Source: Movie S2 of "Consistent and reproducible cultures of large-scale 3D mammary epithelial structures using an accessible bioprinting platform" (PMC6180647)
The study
The authors use a low-cost 3D bioprinter with a pulled-glass microneedle to place small, counted deposits of human mammary epithelial cells at set positions inside an already set gel. They test how cell number, spacing and gel type affect the structures that grow, compared with mixing cells into the gel by hand.

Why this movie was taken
It follows living MCF12A cells (an immortalised, non-tumorigenic human breast epithelial line) printed as a row of deposits with a stated spacing of 500 µm, beginning at day 4 after printing. The gel is not named in the caption; it is probably rat tail collagen I. The number of cells per deposit is not given. Single transmitted-light view, greyscale, no fluorescent marker; the row runs top to bottom. 10× magnification. The printed clock runs from 2017-02-10 22:12 to 2017-02-13 12:27, about 62 h in 250 frames, so about 15 min per frame if evenly spaced. Scale bar 100 µm; measured against it, the deposits look closer together than 500 µm, so the scale is uncertain.

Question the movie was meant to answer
How do the cells in and around neighbouring printed deposits behave over this period?

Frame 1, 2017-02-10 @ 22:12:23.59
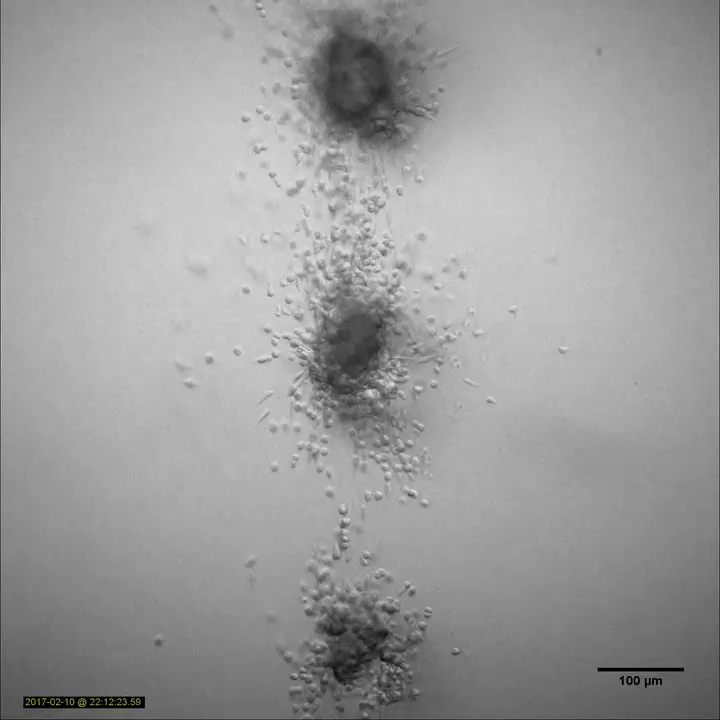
Three printed deposits of MCF12A cells sit in a gel, each a miniature tissue whose cells can adhere to one another or to the surrounding matrix. In other work, mammary epithelial cells bind each other through E-cadherin and grip collagen through integrins; actomyosin contraction then compacts clusters, pulls on fibres and can align them between neighbouring clusters, giving cells a guided, stiffer path. If this gel is collagen I, as is likely, the row tests whether neighbours stay separate, exchange cells or join.

By day 4 the deposits are neither isolated nor fused. The upper and middle ones have dense, light-blocking cores many cells thick, while the lowest is looser, with individual cells still distinct. Around each lies a halo of mostly rounded single cells and small groups, plus some spindle-shaped cells pointing outward, a shape that suggests they are polarised and gripping matrix. Cells are most plentiful along the row: they nearly fill the gap between the upper and middle deposits, where faint lengthwise streaks could be tensed fibres or thin cell processes, but only a short file of cells spans the lower gap. This bias could reflect directed migration, or cells scattered along the row during printing; a single frame cannot separate them, nor show whether the rounded cells are motile, dividing or dying.

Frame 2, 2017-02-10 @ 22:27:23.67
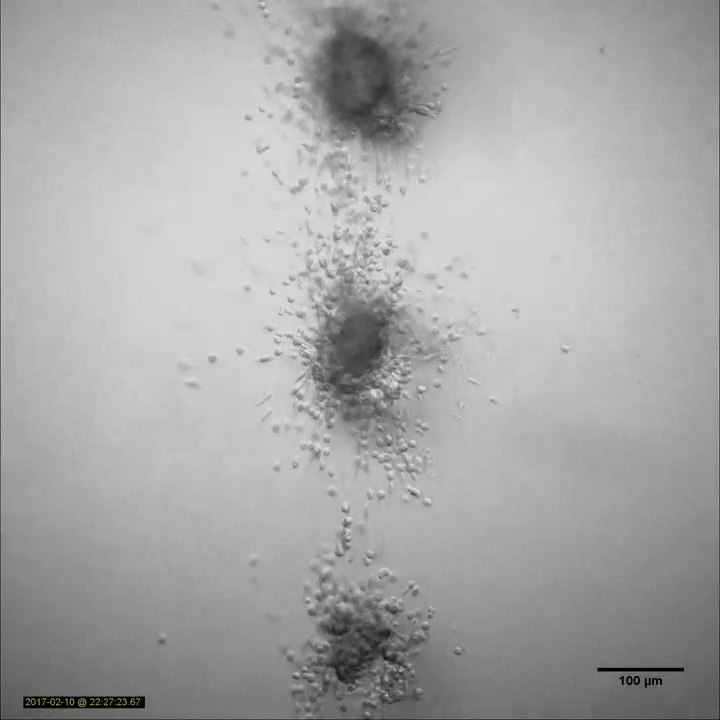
The tissue is essentially unchanged over these 15 minutes: the deposits keep their shapes and spacing, and I see no clear cell exchange, division or gap closure. Nearly everything, including isolated cells far from the row, moves together by a few micrometres, so this is drift of the field with a slight focus change, not matrix contraction, which would draw cells toward the deposits.

That stillness fits cells embedded in a gel. In other work, epithelial cells in collagen must extend a protrusion, grip fibres and pull the body forward, typically covering less than a cell length in this time. The halo cells could therefore be motile without showing it yet.

The lengthwise streaks below the upper deposit persist, and some lead to rounded cells. They are therefore lasting structures, probably thin cell processes or fibres under tension, though these two frames cannot tell which.

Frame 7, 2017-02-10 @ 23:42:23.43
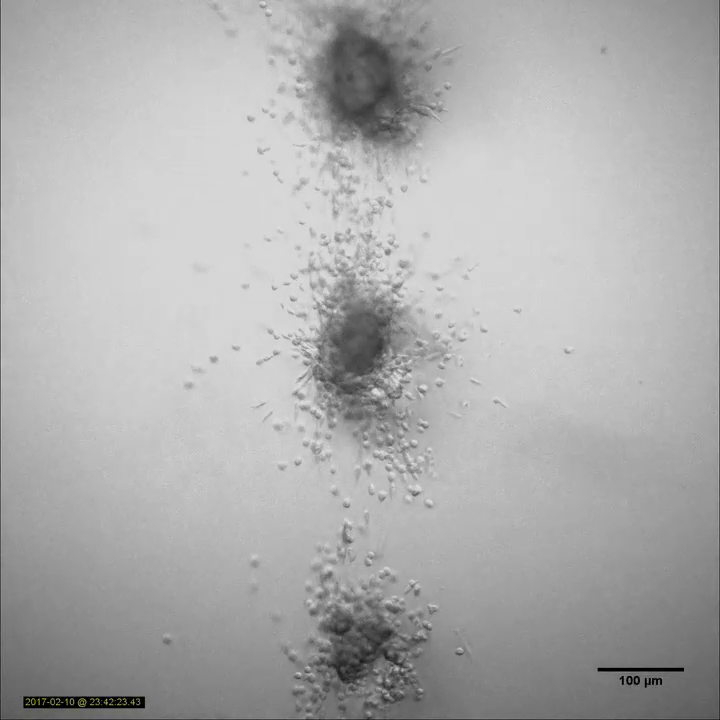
The halo cells have begun to show that they are motile, each moving largely on its own while the deposits hold their places. Over 75 minutes the short file in the lower gap comes apart: its uppermost cell edges toward the middle deposit while the cells behind it stay bunched closer to the lowest one. Beside the middle deposit, a few spindle-shaped and single cells shift slightly outward, beyond the shared drift of the field, and a thin process or slender cell appears beside an isolated cell near the lowest deposit.

This fits slow mesenchymal-style crawling, in which actin pushes out a protrusion, integrins grip fibres and myosin pulls up the rear. The file's loosening suggests weak or short-lived cell–cell adhesion there, so this gap is not yet being bridged by a cohesive strand. The dense cores neither approach each other nor clearly compact, so any pull between deposits is too weak or slow to show.

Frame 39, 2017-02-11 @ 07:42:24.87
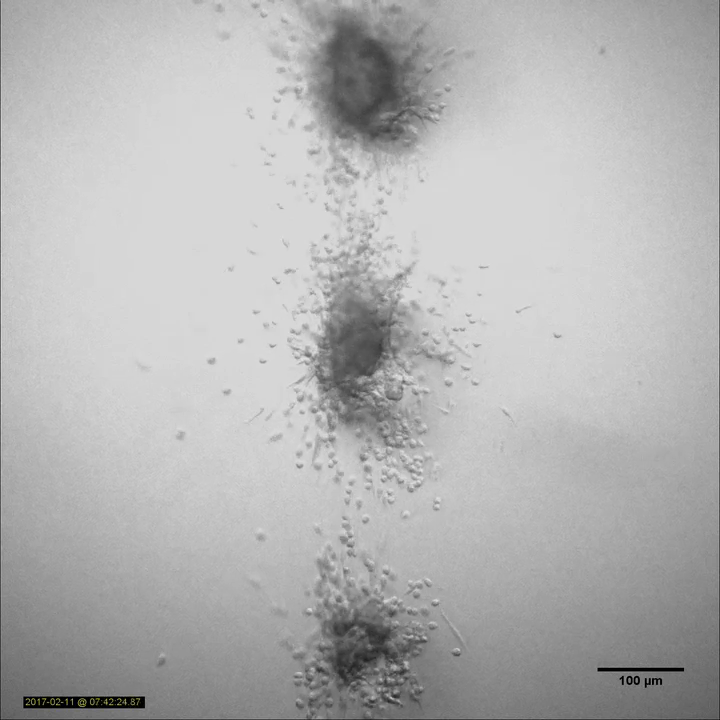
Over these eight hours the halo cells keep remodelling and moving individually while the three cores hold their spacing. In the lower gap, cells from both sides now form a loose, nearly continuous file from the middle deposit toward the lowest. Gaps remain between the cells, so this is probably traffic along a shared path, perhaps tensed fibres, rather than a cohesive epithelial bridge.

Beside the lowest deposit, the slender process noted earlier has become a spindle several cell diameters long, angled toward the deposit, as expected of a cell gripping and pulling on matrix. A previously compact cell far out beside the middle deposit is also spindle-shaped now, and another spindle has moved outward, so cells change shape and do not all head along the row.

The middle deposit sends out a short, spiky strand at its upper flank, and the lowest core loses its lobed outline. Tighter cell–cell adhesion could explain that smoothing, though a focus change could too.

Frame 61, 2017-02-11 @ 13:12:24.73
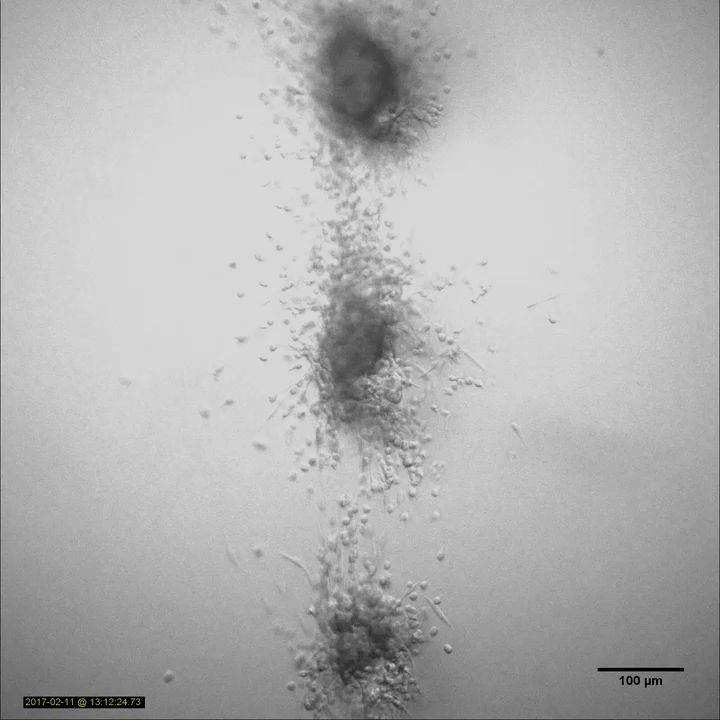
The halo cells are increasingly lining up along the row, thickening the traffic between deposits while the cores hold their spacing. In the upper gap, cells now form a denser column. In the lower gap, the file widens into several lengthwise strands above the lowest deposit, and cells under the middle one are also drawn out along the row. A sparse stretch still separates the two fringes, so they approach without joining. Contact guidance along tensed fibres would explain this, though no fibres are resolved.

Cells away from the row follow no single direction. The spindle beside the lowest deposit moves inward and shortens, as when a crawling cell retracts its rear, while two spindles far out beside the middle deposit travel roughly 20 µm further away (on the printed scale), only a few micrometres per hour.

The middle deposit's spiky strand no longer stands out, so it was not a lasting outgrowth. The lowest core remains ragged, so the smoothing I noted earlier was probably focus, not tighter adhesion.

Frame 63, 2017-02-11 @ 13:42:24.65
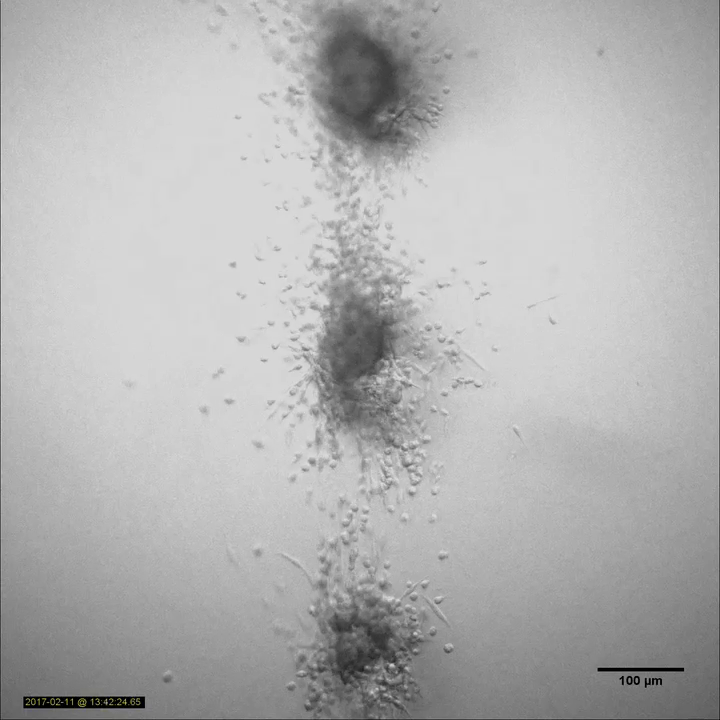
The halo cells keep crawling individually, but over half an hour this amounts to a few micrometres, so the tissue's overall arrangement holds. Beside the lower gap, one rounded cell shifts slightly toward the row while its neighbour nearer the lowest deposit shifts away, and a cell out beside the middle deposit edges outward. These opposed movements point to independent motility rather than field drift or a collective pull by the gel. Farther up that flank, an elongated, angular pair now looks more compact and rounded, perhaps because protrusions have retracted, though focus could contribute.

The long spindles beside the lowest deposit keep nearly the same position and angle, which suggests that their grip on the matrix outlasts this interval. The lengthwise strands also persist, but the sparse stretch in the lower gap remains open and the cores do not approach. The alignment along the row is therefore lasting, while its thickening is a slower process, on the scale of hours.

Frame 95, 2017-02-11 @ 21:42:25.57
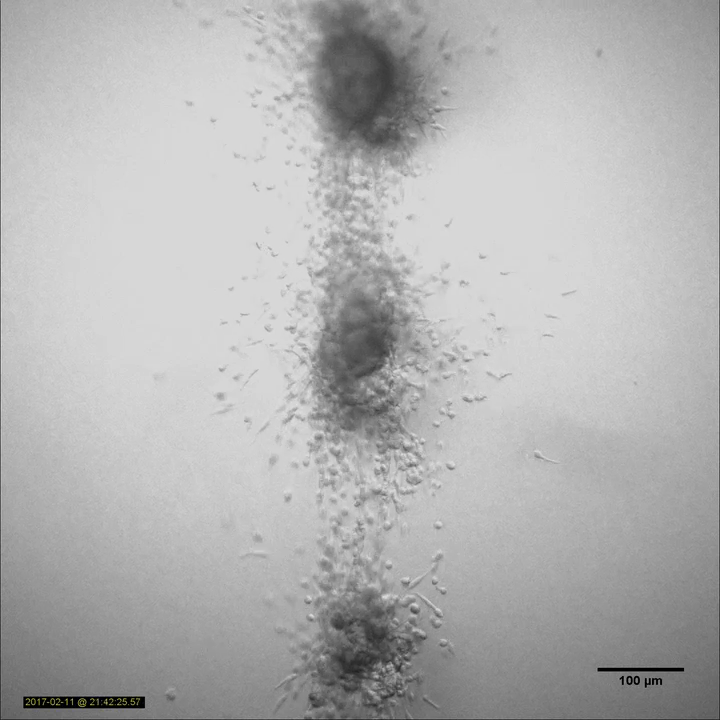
The cells have populated both gaps, so the three deposits are now linked by continuous cell traffic. In the lower gap, the sparse stretch fills gradually from both fringes, while cells in the upper gap pack into a straighter-sided column with clear lengthwise streaks. Cells gathering between cores that barely change spacing fits migration guided by matrix tensed between deposits, though no fibres are resolved. Many bridging cells remain separate and rounded, so this is still a crowded path rather than a cohesive epithelium.

Division adds cells too. Beside the lowest deposit, a single round cell becomes an adjoining pair at 19:12. The long spindle nearby then draws in to a sphere at 19:57, adjoining cells take its place by 20:12, and a shorter spindle re-extends slightly nearer the deposit by 20:42. Letting go of the matrix, rounding up, dividing and regripping would explain this sequence.

The flanks keep dispersing. Slender cells fan out radially from the middle deposit, as if following fibres pulled toward it, and one distant cell travels about 40 µm farther out on the printed scale, roughly 5 µm per hour, ending with a long process stretched ahead of it.

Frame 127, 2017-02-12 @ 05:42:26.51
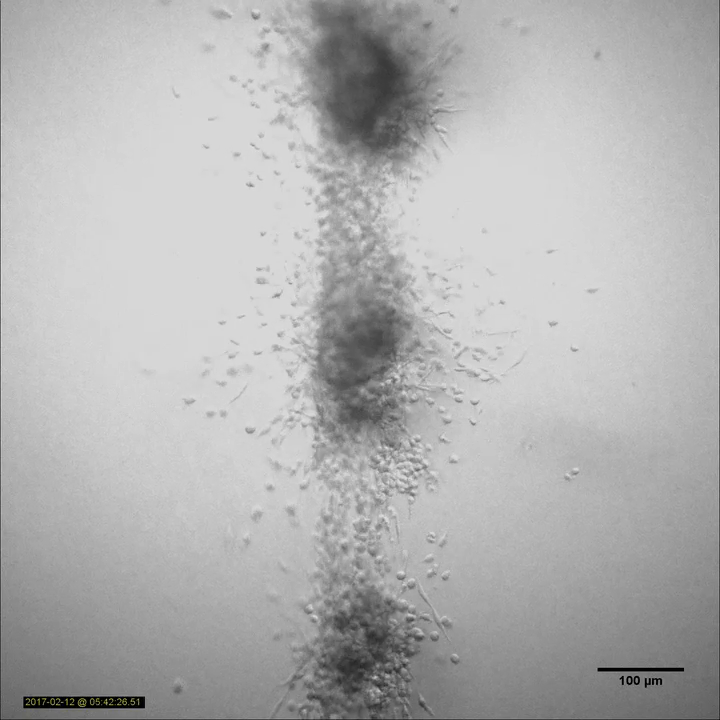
The traffic between deposits is starting to become tissue. In the upper gap, cells pack into a denser column that merges with the top of the middle deposit, blurring its boundary. Directly below the middle core a second dense mass builds up, and beside the row a loose group gathers into a tight patch of rounded cells touching one another. Cell–cell adhesion would explain the patch; in culture, MCF-12A cells inside epithelial colonies carry E-cadherin at their contacts, while elongated cells outside them lack it (PMC5859508). My "crowded path" reading therefore no longer fits everywhere, although the rest of the lower gap remains looser. The cores keep their spacing, so the gaps are filling with cells rather than closing by contraction.

Division contributes even far from the row. The distant cell crawls roughly 40 µm farther out behind its long process, draws in to a sphere at 03:12, and two adjoining cells occupy its place by 03:27.

Beside the middle deposit, cells lengthen and line up end to end in radial files, and near the lowest a long spindle re-forms after breaking into shorter bodies. Gripping and following tensed matrix would explain both, so dispersal continues alongside joining.

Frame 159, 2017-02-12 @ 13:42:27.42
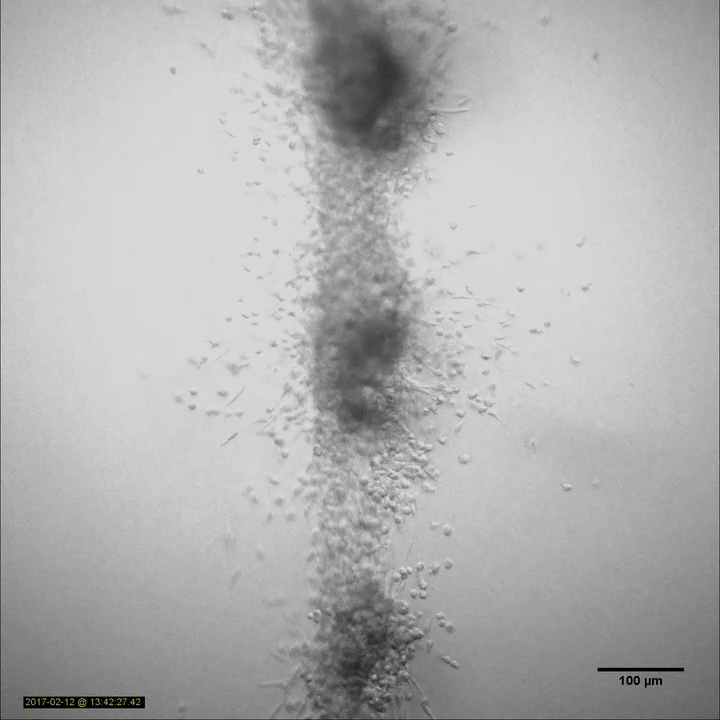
The bridges between deposits keep filling, while cells at their edges still separate and crawl. In the upper gap, cells form a more uniform column that runs into the middle deposit, and in the lower gap they pack the formerly open stretch into a broad band reaching the lowest core. The mass below the middle core also darkens, so that deposit now has two dense parts with a paler zone between them. The cores keep their spacing and none grows paler, so the gaps are not being filled by emptying the cores; cells are probably dividing as well as arriving.

The patch below the middle deposit stretches along the row and a few edge cells spread, yet most of its cells keep touching throughout. Its contacts therefore outlast these eight hours as a group, although partners may be exchanged and no junctions can be seen.

The distant daughters have moved about 35 µm apart on the printed scale, resuming crawling after division. On one flank of the middle deposit, many radial files give way to scattered, often compact cells, although a strand persists low on that flank, while the opposite flank keeps long spindles. The long spindle above the lowest deposit shortens and rounded cells gather at its place, so its grip on the matrix was reversible.

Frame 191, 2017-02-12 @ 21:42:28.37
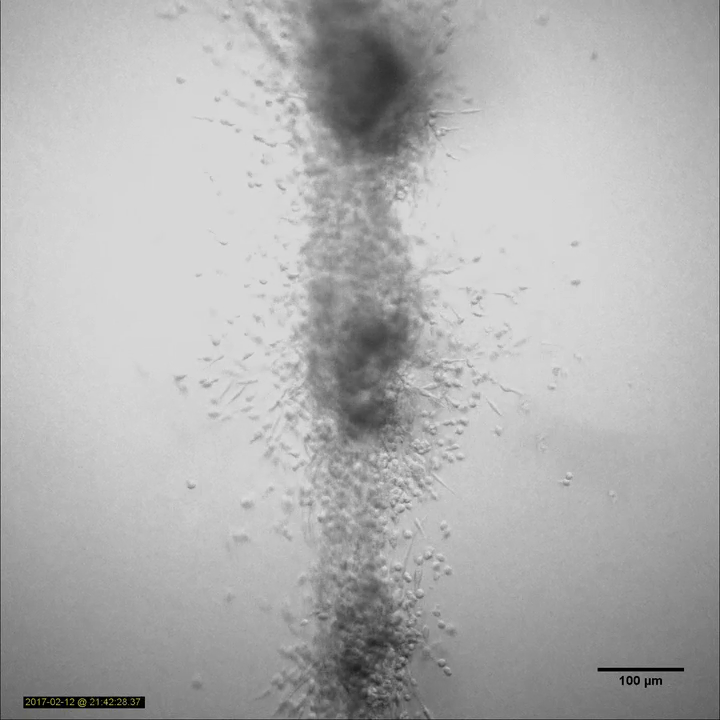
The three deposits are now joined by continuous tissue that thickens while its edges keep shedding migratory cells. The upper bridge broadens by roughly 10 µm on each side on the printed scale and merges further with the top of the middle deposit, yet the cores keep their spacing and stay distinct. Growth and local movement therefore explain the joining better than contraction does.

Division feeds this. Beside the lower gap, one large round cell becomes a touching pair within the first hour. Of the two daughters far out, one crawls about 20 µm farther out. The other alternates between compact and tapered shapes, rounds up around 20:27, and is replaced by two touching cells at 20:57. With no close neighbour to supply the second cell, this is very probably another division, about 17.5 hours after the first.

On the flank of the middle deposit where cells had scattered, some elongate again into radial spindles, while the opposite flank keeps its spindles throughout, and new files reach outward from the upper deposit. The scattering was thus local and temporary. Renewed alignment fits cells regripping fibres tensed by the tissue, though no fibres are resolved.

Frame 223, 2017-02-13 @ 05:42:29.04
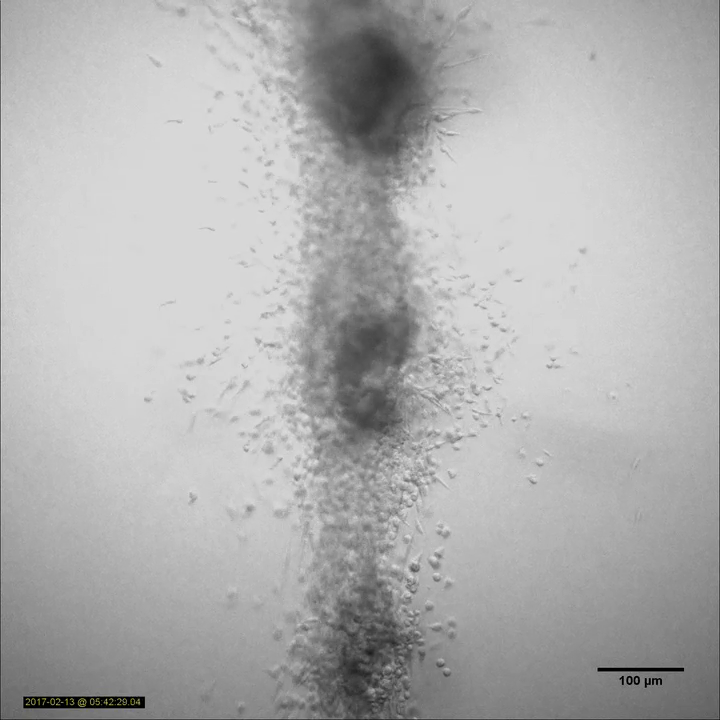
The joined tissue keeps its three distinct cores while dispersal at its edges continues. In the upper bridge, cells become harder to tell apart, as expected if they pack more closely or in more layers, although the bridge hardly widens. The middle deposit consolidates: one of two paler spots within its lower half fills in, and its dense parts gradually gain a smoother, sharper edge inside the paler mantle. Cells packing in, tighter adhesion and cortical tension could cause this, as could focus. The spacing of the cores still gives no sign that contraction pulls them together.

The upper deposit extends more slender cells radially from one flank, while cells opposite move farther out. Beside the middle deposit, many long spindles shorten or scatter, yet others gather into a tangled fringe low on one flank, so alignment is again local and reversible.

The touching pair from the second likely division separates to about 20 µm, stretches into spindles on the way, and travels roughly 35 µm back toward the row. This supports division and shows that isolated cells are not committed to moving outward.

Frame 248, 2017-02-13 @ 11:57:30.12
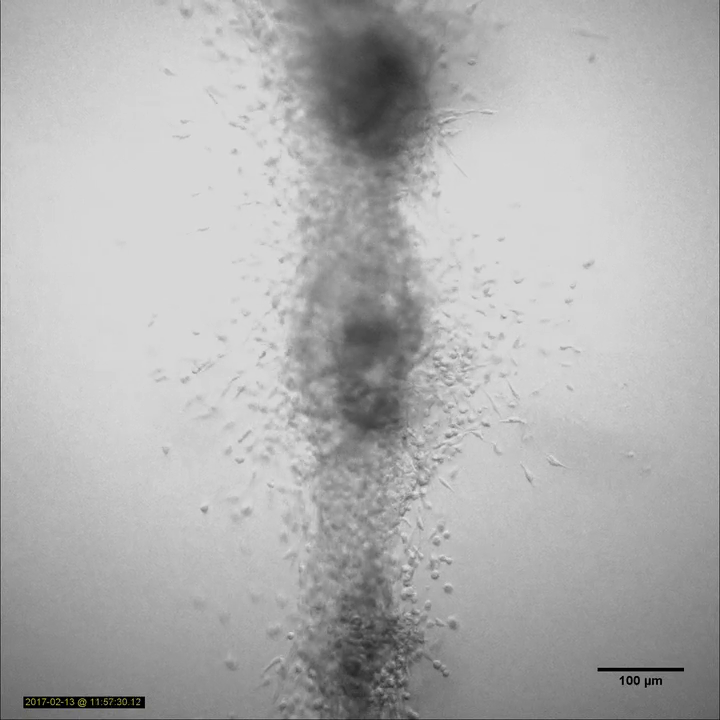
The middle deposit spreads slightly within the joined tissue. Its mantle advances by about 6 µm on one flank on the printed scale, and on the other the dense core's edge pushes out by about 7 µm while the mantle there hardly moves. The two dense parts, already separate, stay as dark as before, but the paler patch between them becomes gradually clearer. Local thinning as cells move, cell death or a small early cavity could all make the patch paler, and this view cannot separate them. The sharper edge in my last note therefore did not mark lasting compaction. The cores still keep their spacing, so the deposits are not being pulled together.

At the flanks, cells trade shapes. In the tangled fringe beside the middle deposit, long spindles give way to compact cells, although a few still reach outward, and the upper deposit keeps only a few of its slender outgrowths. Farther out, isolated rounded cells, including the recently divided pair, stretch into spindles with fine processes, as expected of cells regripping matrix to crawl. Joining and dispersal thus continue together, and neither shape marks a fixed cell fate.

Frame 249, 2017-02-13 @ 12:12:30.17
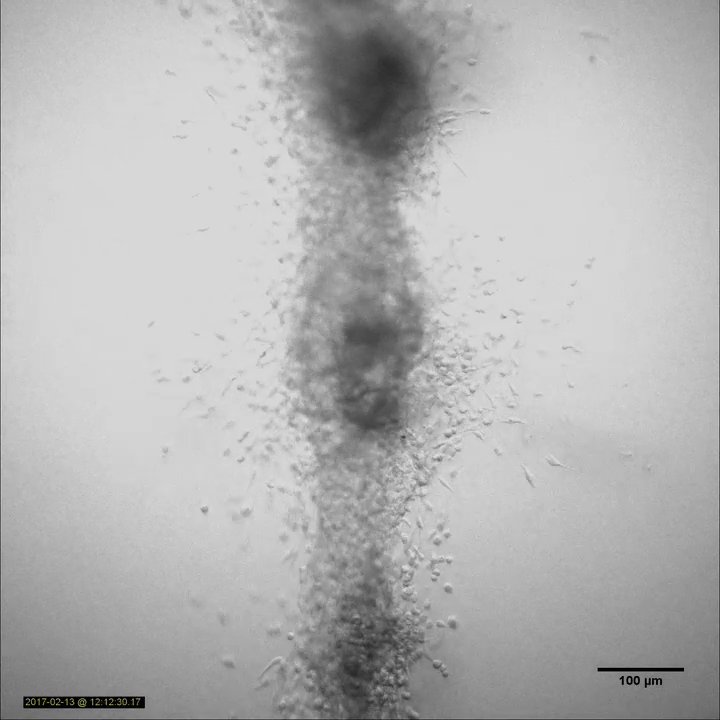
The tissue holds its arrangement over these 15 minutes, while individual cells at its edges keep reshaping. The cores do not approach, both bridges stay filled, and the middle core keeps its two dense parts around the paler patch. That patch is therefore not a single-frame focus artefact, though its cause remains open.

On one flank of the middle deposit, a slender radial strand shortens, leaving more compact cells near its inner and outer ends. The tip of the upper deposit's longest outgrowth also draws back by nearly 10 µm on the printed scale, and its leading cell becomes more compact. Beside the lowest deposit, by contrast, a spindle lengthens outward. Cells releasing and regaining matrix grip independently would explain these opposite changes, although this image is less crisp than the one before, so the finest processes could be lost in it. Shape can thus change within minutes, whereas bridge filling took many hours, so the joined cord outlasts the constant turnover of protrusions at its margins.

